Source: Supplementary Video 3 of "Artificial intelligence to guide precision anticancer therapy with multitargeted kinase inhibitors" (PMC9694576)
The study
The authors use a graph neural network, CancerOmicsNet, to predict how cancer cell lines respond to kinase inhibitors, and test selected predictions by live-cell imaging of breast, pancreatic and prostate cancer lines treated with drugs at a range of doses.

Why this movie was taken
It is the vehicle (DMSO) control for the Panc 04.03 wells, a human pancreatic adenocarcinoma line; companion movies show the same line with a kinase inhibitor. Cells were seeded at 5000 per well in 384-well plates and left overnight before treatment. Nuclei are red (Incucyte Nuclight Red, delivered by lentivirus); red nuclei were counted to follow cell number. The grey image is the transmitted-light view. Single panel, IncuCyte S3, 10x objective; field 1.75 x 1.29 mm, scale bar 400 µm. The printed clock runs from 0d 0h 0m to 3d 0h 0m, about 2 h per frame if evenly spaced. Whether it is from the first or repeat experiment is not stated.

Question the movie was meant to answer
How do the number of red nuclei and the appearance of the cells behave over three days without drug, as a reference for the treated wells?

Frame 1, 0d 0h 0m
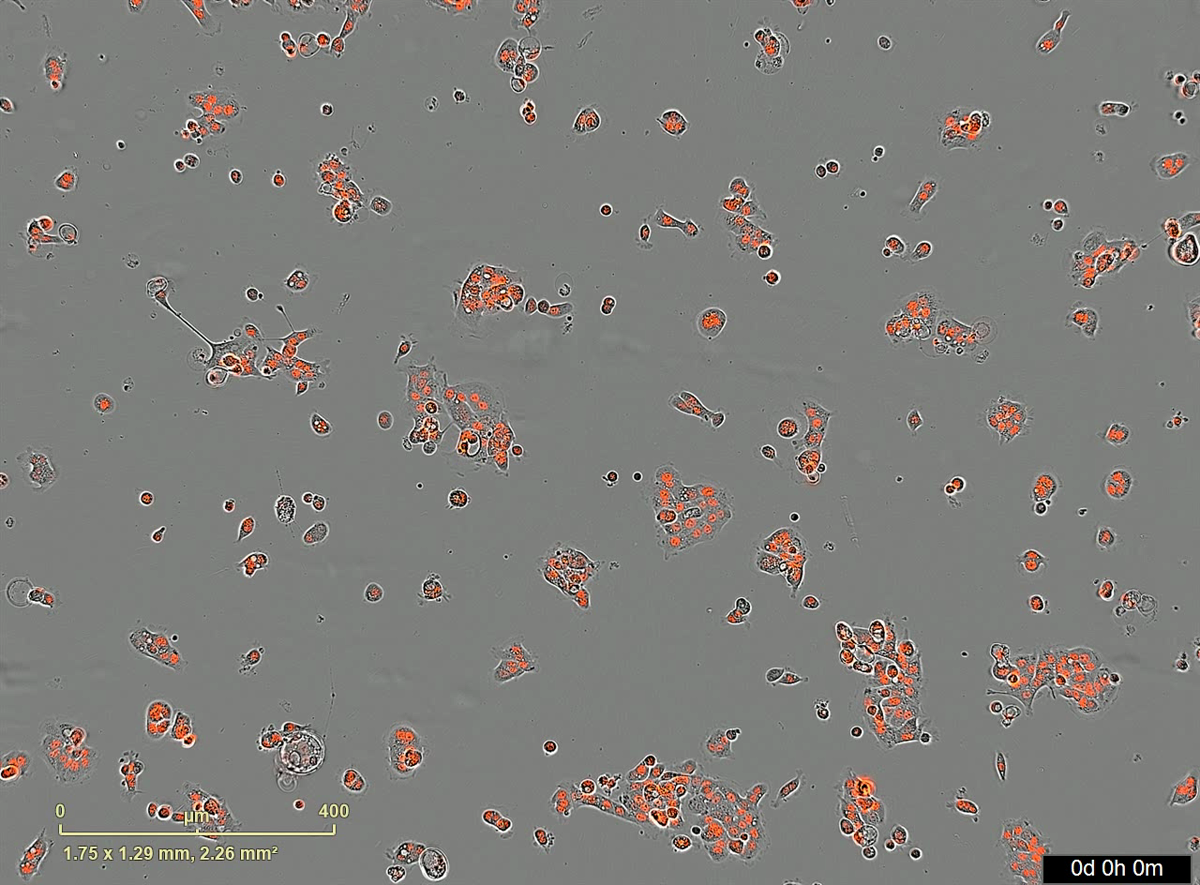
Panc 04.03 is an epithelial pancreatic ductal adenocarcinoma line, reported elsewhere to carry mutant KRAS, so growth signalling through kinase cascades probably keeps its cells cycling without strong external cues. Its cells attach to the plastic through integrins, spread by actin-driven protrusion, and hold to neighbours through cell junctions, so that dividing cells tend to build islands. Nuclight Red labels the nuclei, so the count follows cell number, provided cells keep the reporter and dying cells lose it or detach. This DMSO well asks how the population expands when no kinase is inhibited, the baseline for the treated wells.

After a night of attachment the culture is sparse and unevenly established. Some cells have flattened into cohesive islands of a few to several dozen labelled nuclei, which probably come partly from clumps seeded together, since one night allows little division. Many others are still single, compact and phase-bright; they could be slow to spread, in mitosis or dying, and one frame cannot separate these. One island is joined to a rounded body by a long, thin process, either a protrusion or a retraction fibre. Several cells hold large clear vacuoles, and some bodies lack nuclear signal, so unlabelled or dead cells are already present before any drug comparison.

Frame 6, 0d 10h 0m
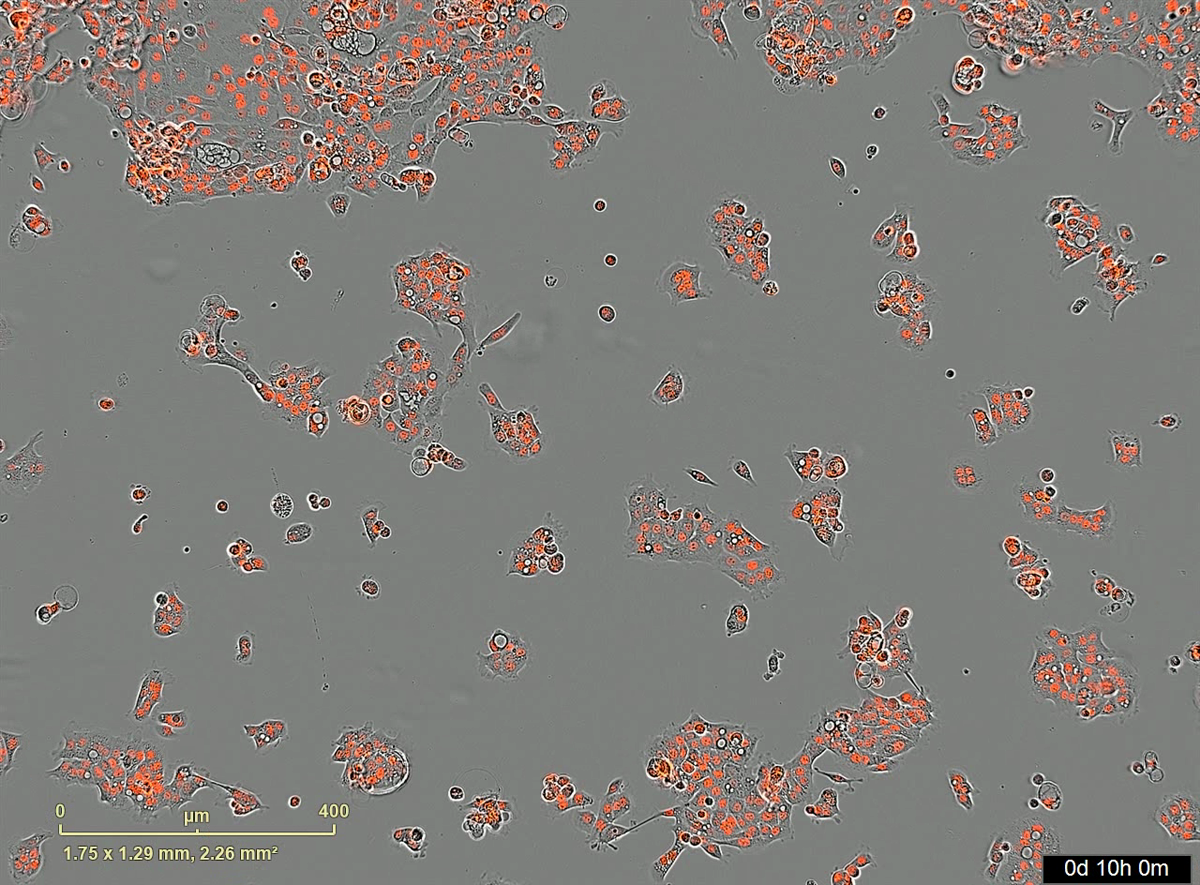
The cells are now mostly migrating and sorting into larger epithelial groups, faster than division could build them. A broad sheet with many labelled nuclei enters from beyond the upper edge, appearing by 2 h and advancing roughly 250 µm by 10 h, while isolated vacuolated cells lower down stay in place. It moves as a mostly cohesive front and takes in small clusters in its path. This is probably collective migration: leading cells pull with actin protrusions and integrin adhesions while junctions hold the followers. About four-fifths of the nuclei gained by 10 h lie in the upper third of the field, where the sheet arrives, so most of this rise is immigration and the count overstates proliferation.

The islands also remodel. One opens into a ring by 4 h and sheds a small cluster by 6 h, while a neighbouring island reaches down and joins it; two lower islands link by 10 h. The earlier thin process shortens and draws its rounded body into the island by 8 h, so it was probably an anchored, contractile connection. By 10 h that island is stretching again, and its cells form a thicker bridge between two halves. Fewer compact single cells remain, consistent with spreading and merging, though some may have detached.

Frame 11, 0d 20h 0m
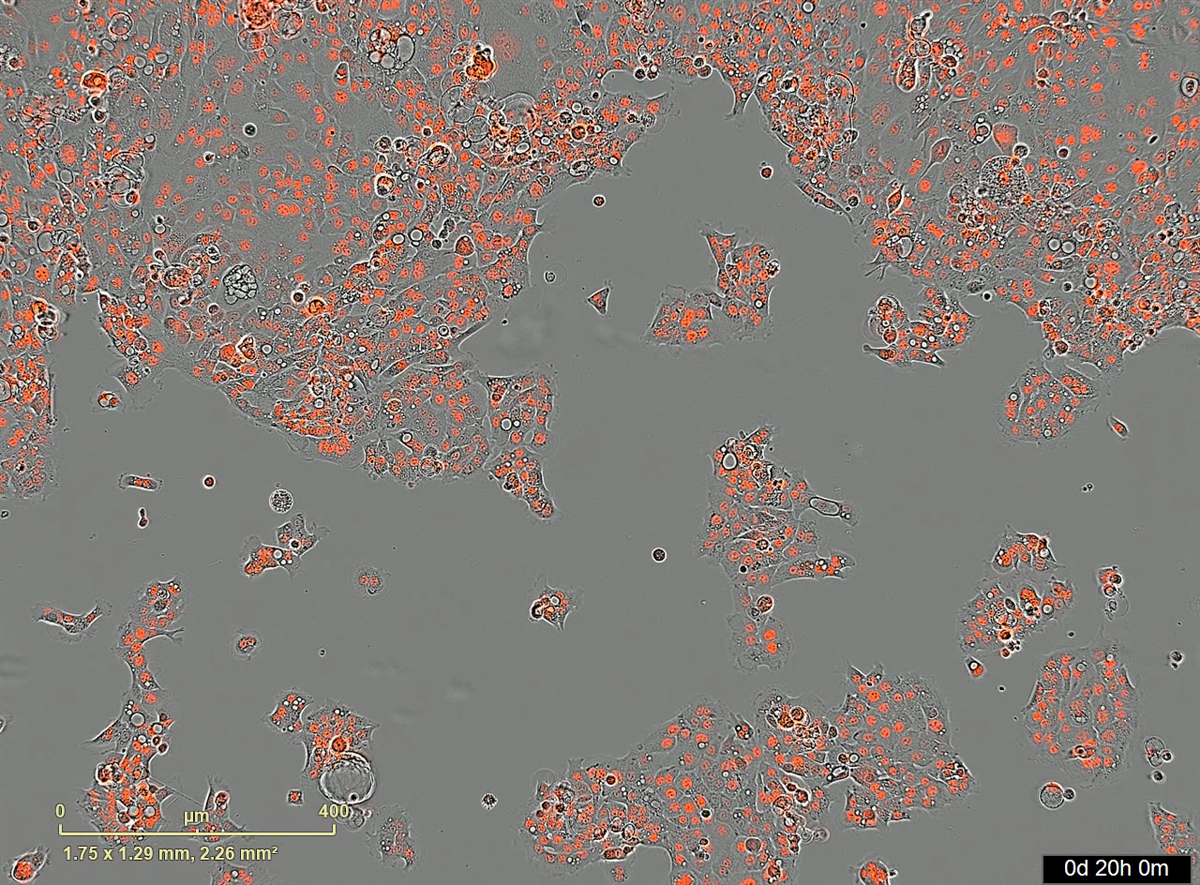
The epithelial sheets now dominate by collective migration and fusion, and the followers move as well as the leaders. A vacuolated cluster inside the upper-left sheet travels about 190 µm toward open plastic, mostly after 16 h, while a rounded body ahead of the front stays put, ruling out stage drift. The sheet touches the central islands at about 14 h and has absorbed the whole group by 20 h. The island beside them was also contracting: the bridge between its two halves draws out to a taut thread at 12 h, then shortens and brings them together by 14 h. This fits actomyosin tension across an anchored link, with new junctions probably sealing each contact.

A second sheet, whose edge was already showing at the upper right by 10 h, advances and joins the first along the top by 18–20 h, so immigration still inflates the nuclear count. Division probably contributes, but cannot be separated here. In the sheet interior, cells are flat with well-spaced nuclei, suggesting spreading. One lower island carries a clear sphere about 80 µm across, perhaps a fluid-filled cyst or a swollen vacuolated cell.

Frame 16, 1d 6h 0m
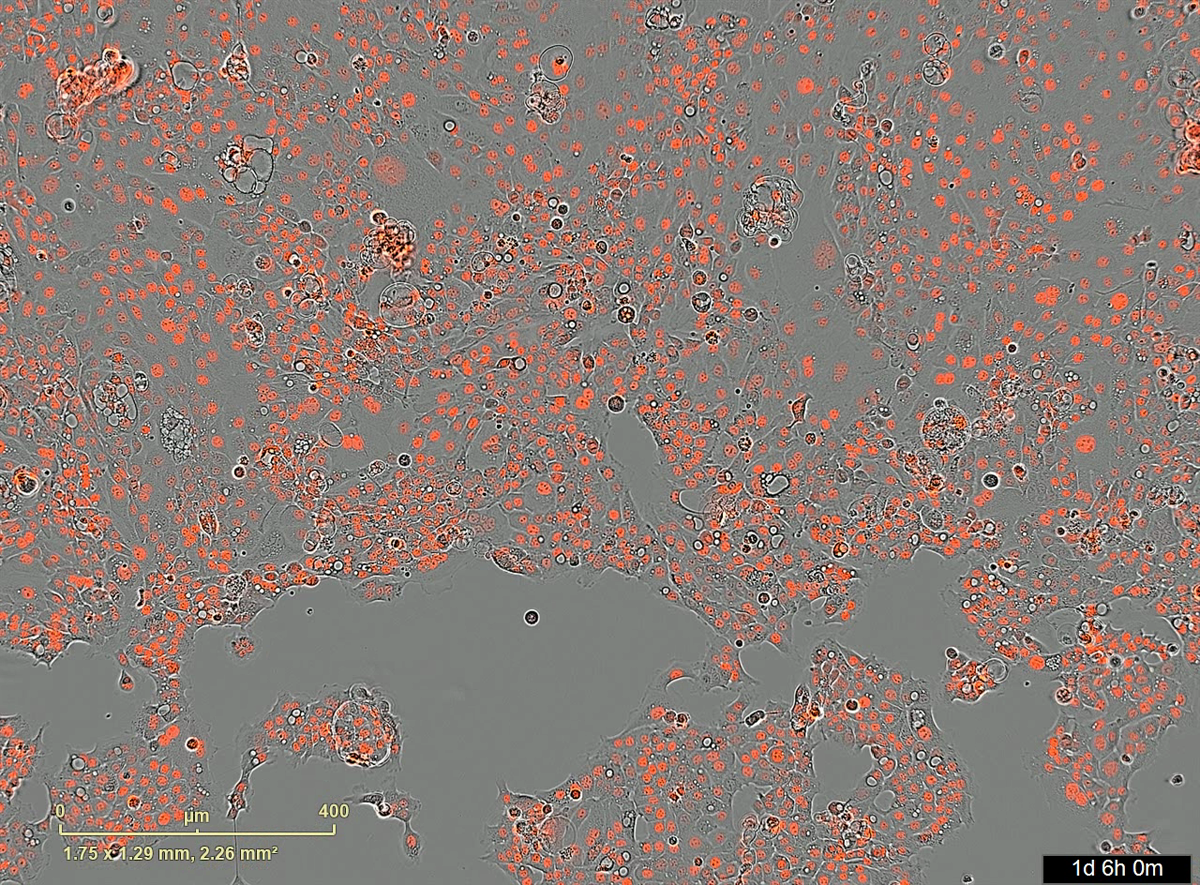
The two epithelial sheets have become one, closing the open plastic between them from the deep end and by pinching across the middle. The right-hand sheet absorbs the small cluster in the notch by 24 h, and this cluster and a few single cells then almost span the gap partway down, while the deep end above them is filling. By 26 h the margins have met there, cutting off a hole about 100 µm wide that is gone by 28 h. Below it the notch narrows to a slit-like cleft by 30 h, and the joining sheets take in the larger central island. Protrusion and tension across the concave margin probably drive closure, with new junctions holding the seam.

Cells behind the front keep streaming: the foamy vacuolated cluster travels about 230 µm in 10 h, so fusion has not yet arrested migration. Immigration and spreading still confound the rising nuclear count as a measure of division. The lower island extends toward the sheet while a gap opens inside it, suggesting internal tension. Labelled nuclei now overlap the spherical structure, but island nuclei lying beneath it would look the same, so it could be a multicellular cyst or one swollen cell.

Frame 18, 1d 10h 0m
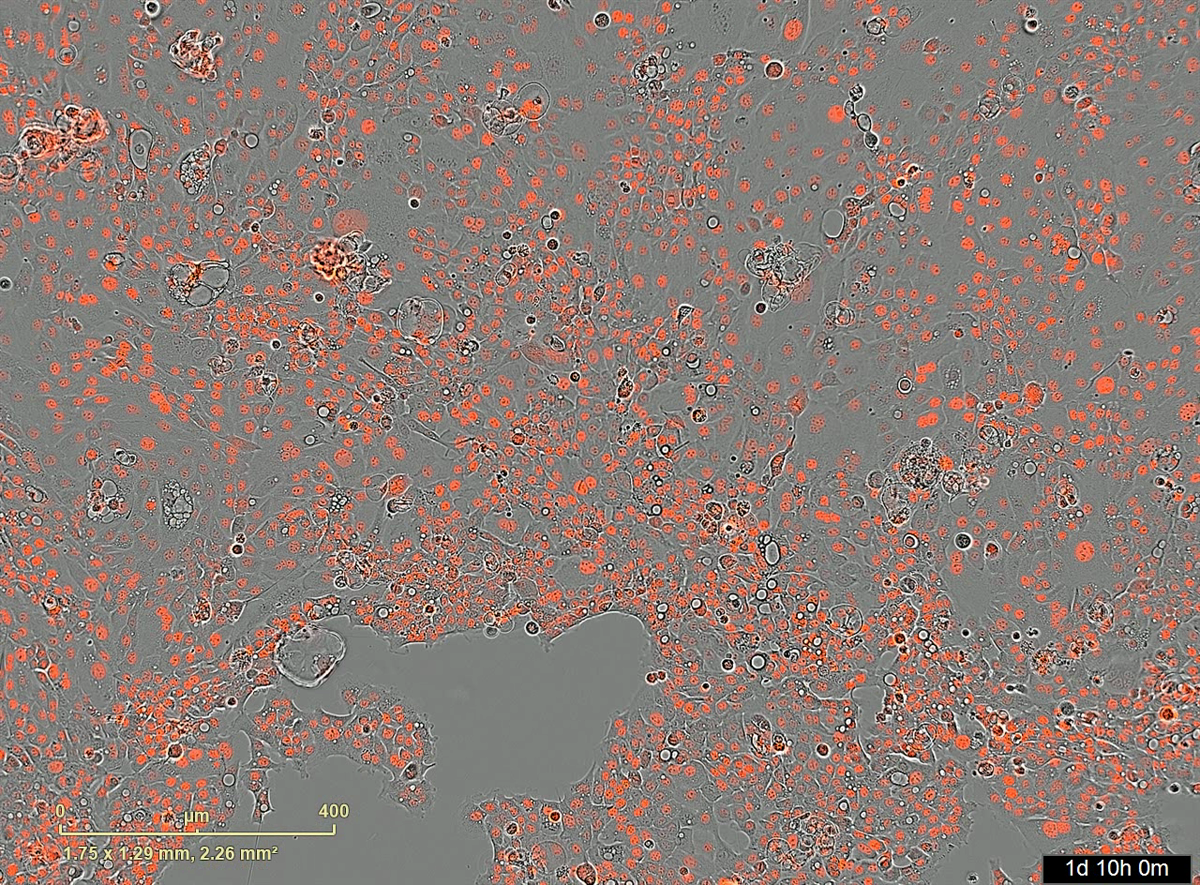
The epithelial sheet has now joined most of the lower islands, leaving one large bay and a few small holes of bare plastic. The slit cleft is gone by 32 h, while the sheet, the small cluster and the lower-right islands close the wide gap between them almost completely by 34 h. The hole inside the lower island also disappears by 32 h, so tension did not keep it open; crawling and purse-string contraction are both plausible. Rear cells still stream: a large labelled nucleus on the right travels about 160 µm in 4 h, the foamy cluster about 105 µm. With cells still entering from above, the count mixes immigration and division.

The spherical structure leaves its island by 32 h, and a similar-sized one now rests against the sheet edge. Probably it detached and lodged there. The labelled nuclei stay in the island, so most probably lay beneath the sphere.

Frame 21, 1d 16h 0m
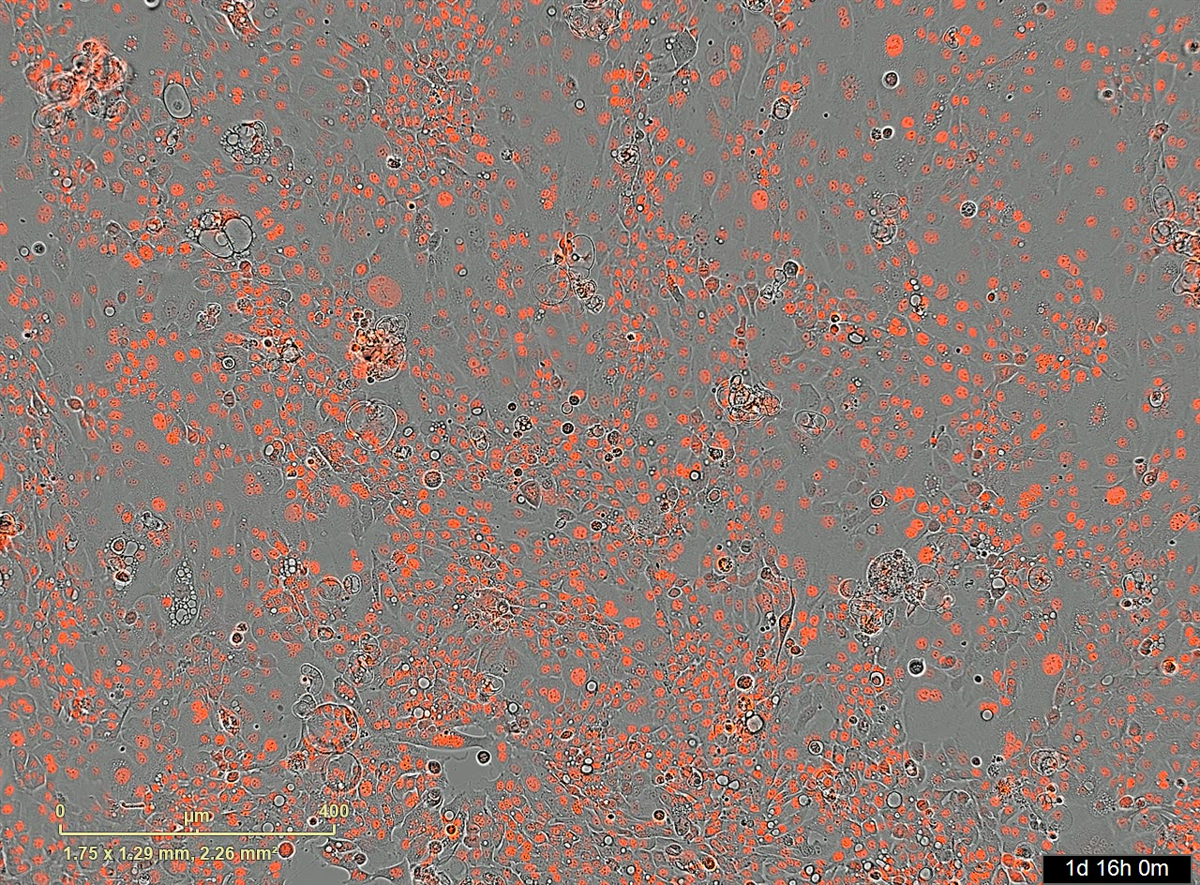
The epithelium has nearly finished covering the plastic. The bay narrows from several sides, is about 175 µm wide at 38 h, and by 40 h is down to a small remnant beside a stretched, spindle-shaped cell, with another gap at the lower edge. Smooth concave margins and continuing cell flow fit both crawling and contractile tension.

Closure has not jammed the sheet. The large labelled nucleus on the right travels about 170 µm in 6 h toward the lower edge, while vacuolated cells at upper left drift the other way. Such diverging flow thins the upper sheet, where nuclei are widely spaced, and probably carries cells out of the field below, so the count now mixes division with both entry and exit.

The cyst-like sphere is squeezed into an oval by 36 h, then two rounded structures sit within the closing tissue, perhaps its remains. On the right, a smooth patch travels with a pair of nuclei, suggesting a very flat, probably binucleate cell, although bare plastic may lie beside it.

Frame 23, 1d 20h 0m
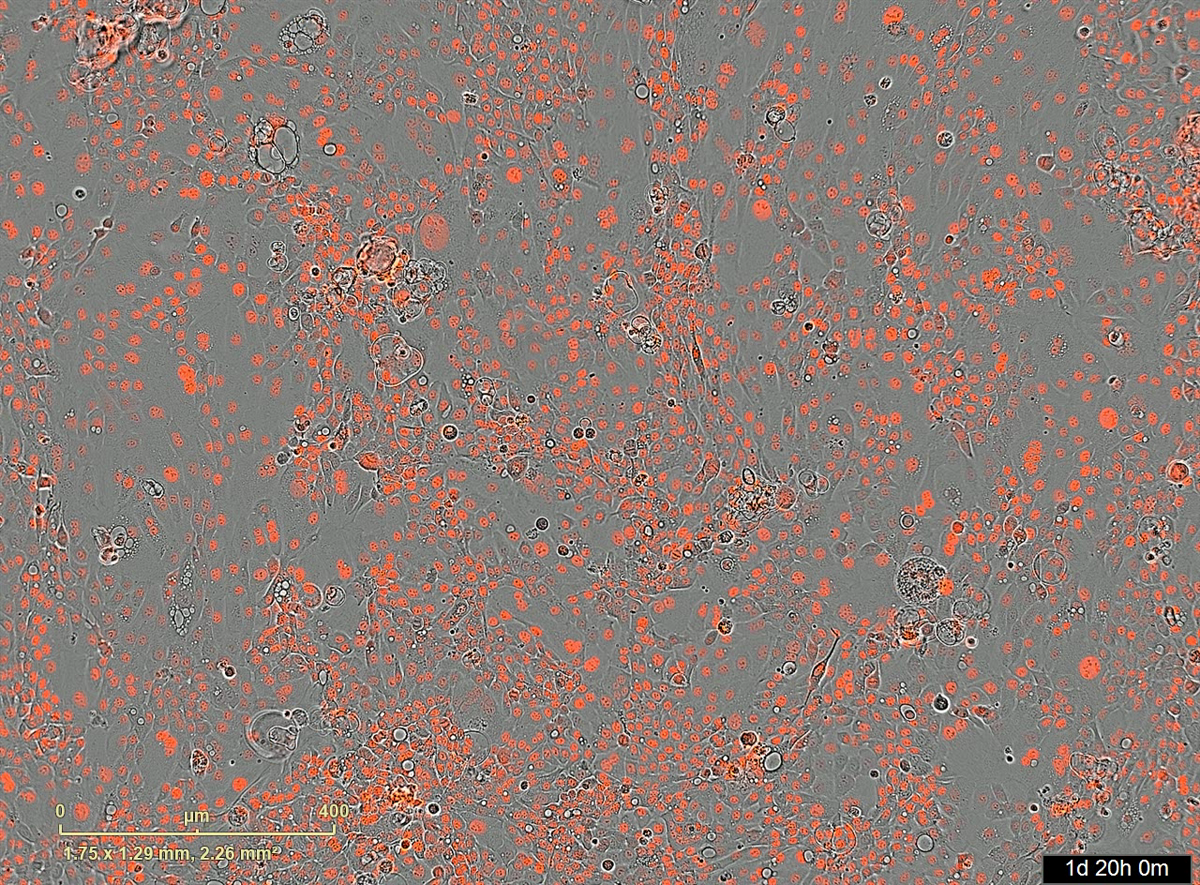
The cells have sealed the last bay and lower-edge gap by 42 h, and continue to flow as a connected sheet. Loss of free edge therefore does not stop movement, and the cells probably generate traction throughout the sheet. At upper left, the foamy vacuolated body travels about 180 µm in 4 h toward the upper edge, and a giant nucleus follows by about 115 µm. At lower right, the spindle cell and the large nucleus move downward until 42 h, then stall or turn back, so the divergence is uneven.

This flow stretches the tissue: cells on the left flatten and their nuclei spread apart, while elongated cells align in a band near the centre. Elsewhere, multilayered clumps draw together and compact into a rosette, and a granular aggregate rounds into a sphere about 80 µm across. Cell–cell adhesion and cortical tension could do this, but dead cells may contribute. Nuclear density now varies with flow, so proliferation remains unresolved.

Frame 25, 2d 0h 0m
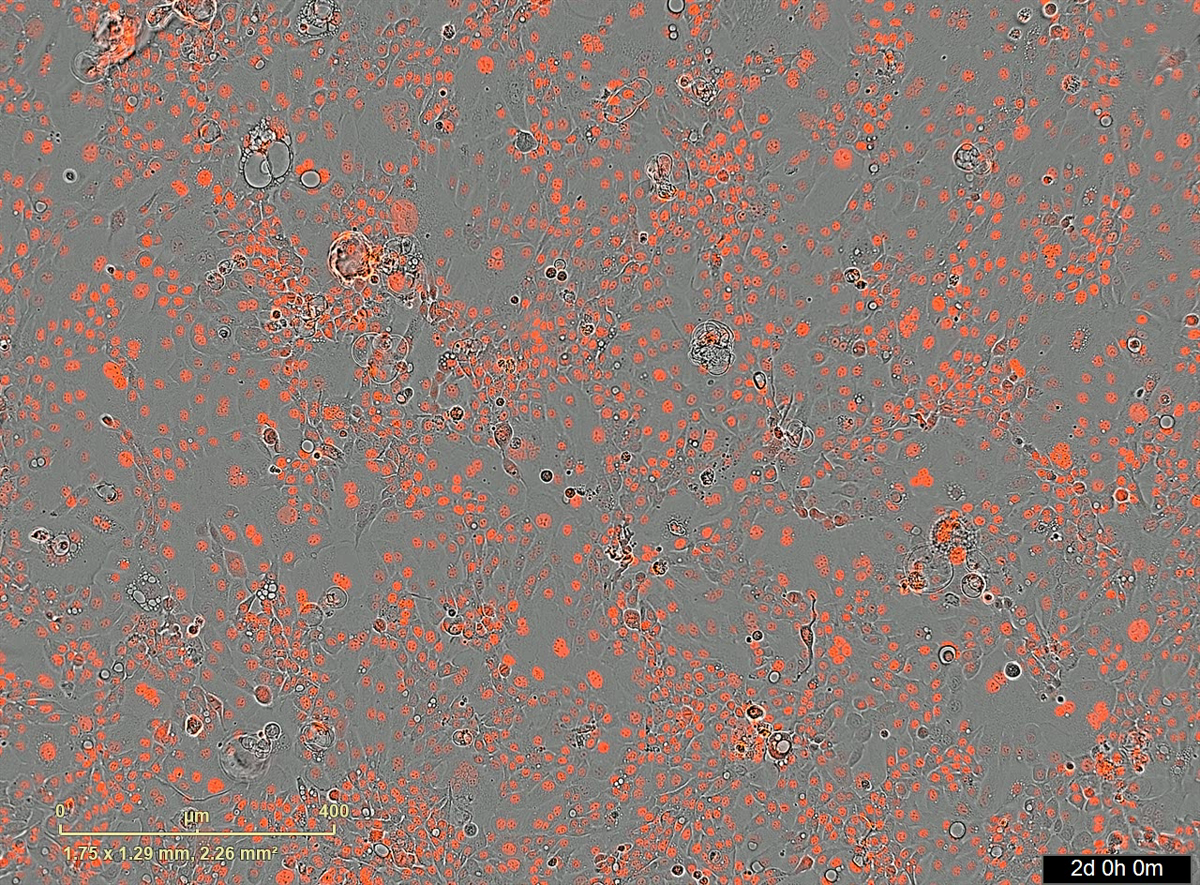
The confluent sheet keeps flowing, but the fastest stream has shifted from the upper left to the centre. There, a ring-like cell or cluster travels about 280 µm toward the upper edge in 4 h and a neighbouring vacuolated body about 230 µm, while the foamy cells at upper left nearly stall. The cells must shear past one another, so their junctions are probably exchanging or stretching. A trio of dark, unlabelled round bodies rides along, more consistent with dead cells or debris carried by the sheet than with mitosis.

Multilayered clumps continue to tighten: the rosette smooths from a scalloped to a round outline, fitting cortical tension. A foamy aggregate moves about 190 µm after 46 h and rounds up, outpacing its neighbours, so it may be only loosely attached. The large clump at upper right leaves the field by 48 h, and the crowded lower centre thins. Fewer nuclei there need not mean death; redistribution still confounds this control's count.

